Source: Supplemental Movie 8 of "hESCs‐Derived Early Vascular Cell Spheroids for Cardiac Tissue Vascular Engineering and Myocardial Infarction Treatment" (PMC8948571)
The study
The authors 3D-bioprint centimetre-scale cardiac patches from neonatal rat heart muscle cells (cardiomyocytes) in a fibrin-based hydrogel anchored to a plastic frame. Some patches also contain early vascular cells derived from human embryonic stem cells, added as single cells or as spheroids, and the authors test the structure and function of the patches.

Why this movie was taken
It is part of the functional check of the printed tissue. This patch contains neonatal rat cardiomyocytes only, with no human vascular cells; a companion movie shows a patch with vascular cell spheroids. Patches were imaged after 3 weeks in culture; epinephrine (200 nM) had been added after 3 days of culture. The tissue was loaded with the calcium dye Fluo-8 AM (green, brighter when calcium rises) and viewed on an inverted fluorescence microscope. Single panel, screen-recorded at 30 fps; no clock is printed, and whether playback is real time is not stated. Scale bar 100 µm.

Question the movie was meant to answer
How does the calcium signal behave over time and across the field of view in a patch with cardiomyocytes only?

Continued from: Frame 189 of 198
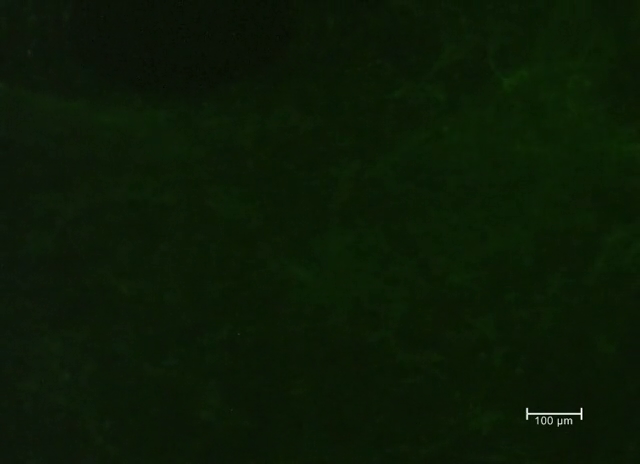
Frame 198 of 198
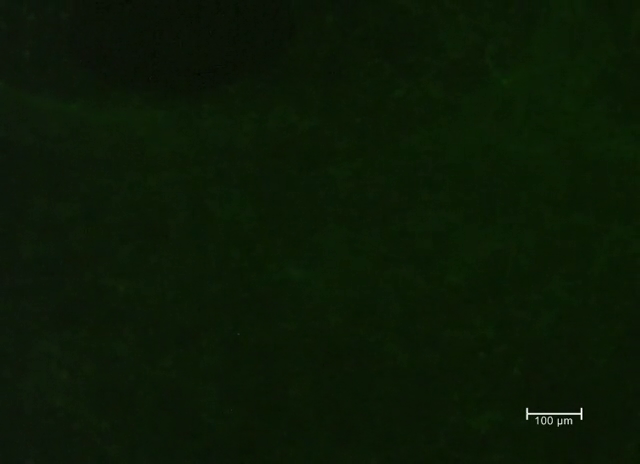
The cardiomyocytes clear most of the calcium from their fourth beat, and the movie ends with the patch close to diastole. Fluo-8 beside the gap falls from about half its rise at frame 189 to about a sixth at frame 198, where the lagging short segment has shrunk to a faint spot; the central patch has blended into the background and the far-side strands fade too. That is 20 frames after the upstroke, in line with earlier beats, so SERCA and the sodium–calcium exchanger probably still keep pace.

Over the movie, this cardiomyocyte-only tissue fires four similar transients at intervals of about 40, 60 and 72 frames. The tissue beside the gap and the central patch rise almost together, and the far side follows weakly a few frames later in every beat, so activity is coupled across much of the field but uneven in strength and timing. Early rises before two beats suggest that excitation enters from the outer edge of the strong territory. The trigger itself lies unseen. Whether the far side is dim because it holds fewer cardiomyocytes, or less dye or focus, remains open, as does whether the lengthening pauses are a true slowing.

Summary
Cardiomyocytes in this patch probably fire when an action potential spreads through gap junctions, opens L-type calcium channels and triggers sarcoplasmic reticulum release. SERCA and the sodium–calcium exchanger then clear the calcium; this mechanism is known from other work, and Fluo-8 shows only the calcium. The tissue fires four transients, with main upstrokes at frames 6 (already climbing from frame 2), 46, 106 and 178 (about 0.2, 1.5, 3.5 and 5.9 s if playback is real time). Cells beside the dark gap, in the central patch and in strands below it rise within one to three frames, stay high for roughly four to seven, lose half the rise by 11–13 frames and return near rest after about 25. The far side answers every beat too, at a bit under half the strength and up to about four frames later. The pauses lengthen from about 40 to 60 to 72 frames, while the resting level stays low and similar. The band along the gap shows no consistent transient. The movie ends with the last beat about five-sixths cleared beside the gap.

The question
The movie largely answers it. Over time, the cardiomyocytes cycle calcium repeatedly but irregularly: they rest at frames 43, 84, 105 and 158, and fire at 6, 46, 106 and 178. Across the field, a territory about 700 µm wide rises almost together, which supports local electrical coupling. The far side follows one-to-one, its upper strands stepping up at frames 8, 50, 110 and 182, so the beat is shared but not strictly simultaneous. Small early rises at the outer edge of the strong territory (frames 45 and 176) suggest that excitation enters there. A slow camera, compression and uncertain playback speed limit any conduction velocity. Four beats cannot establish a rate or trend. The companion vascular patch fires at steadier intervals of 47–52 frames, but one field each cannot show an effect of the vascular cells.

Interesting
First, beat timing varies much more than the transients do. This could mean an unstable pacemaker group, or variable block between it and this field, with calcium handling intact. I am fairly sure of the irregular intervals, but not of the cause or of true slowing. Longer recordings with voltage dye and electrical pacing would test it: steady capture would point to the trigger.

Second, the far side fires weakly and late in all four beats, its lower strands tending to lead the upper ones. Slow conduction through sparse or fibroblast-rich muscle would explain this; neonatal rat monolayers conduct at about 19 cm/s (PMC5431527), far too fast to give a lag of several frames. I am confident of the response, less so of the length of the delay, which compression may exaggerate. Fast optical mapping, then troponin, vimentin and connexin-43 staining of the same field, would test it.

Third, slender, branched cells beside the gap stay bright longer than the diffuse tissue, and the central patch recovers first. The slender cells may clear calcium more slowly, perhaps through less SERCA, but loading or focus could explain it. I am fairly sure of the order, not of its cause. Ratiometric dye, a faster camera and SERCA staining would test it.

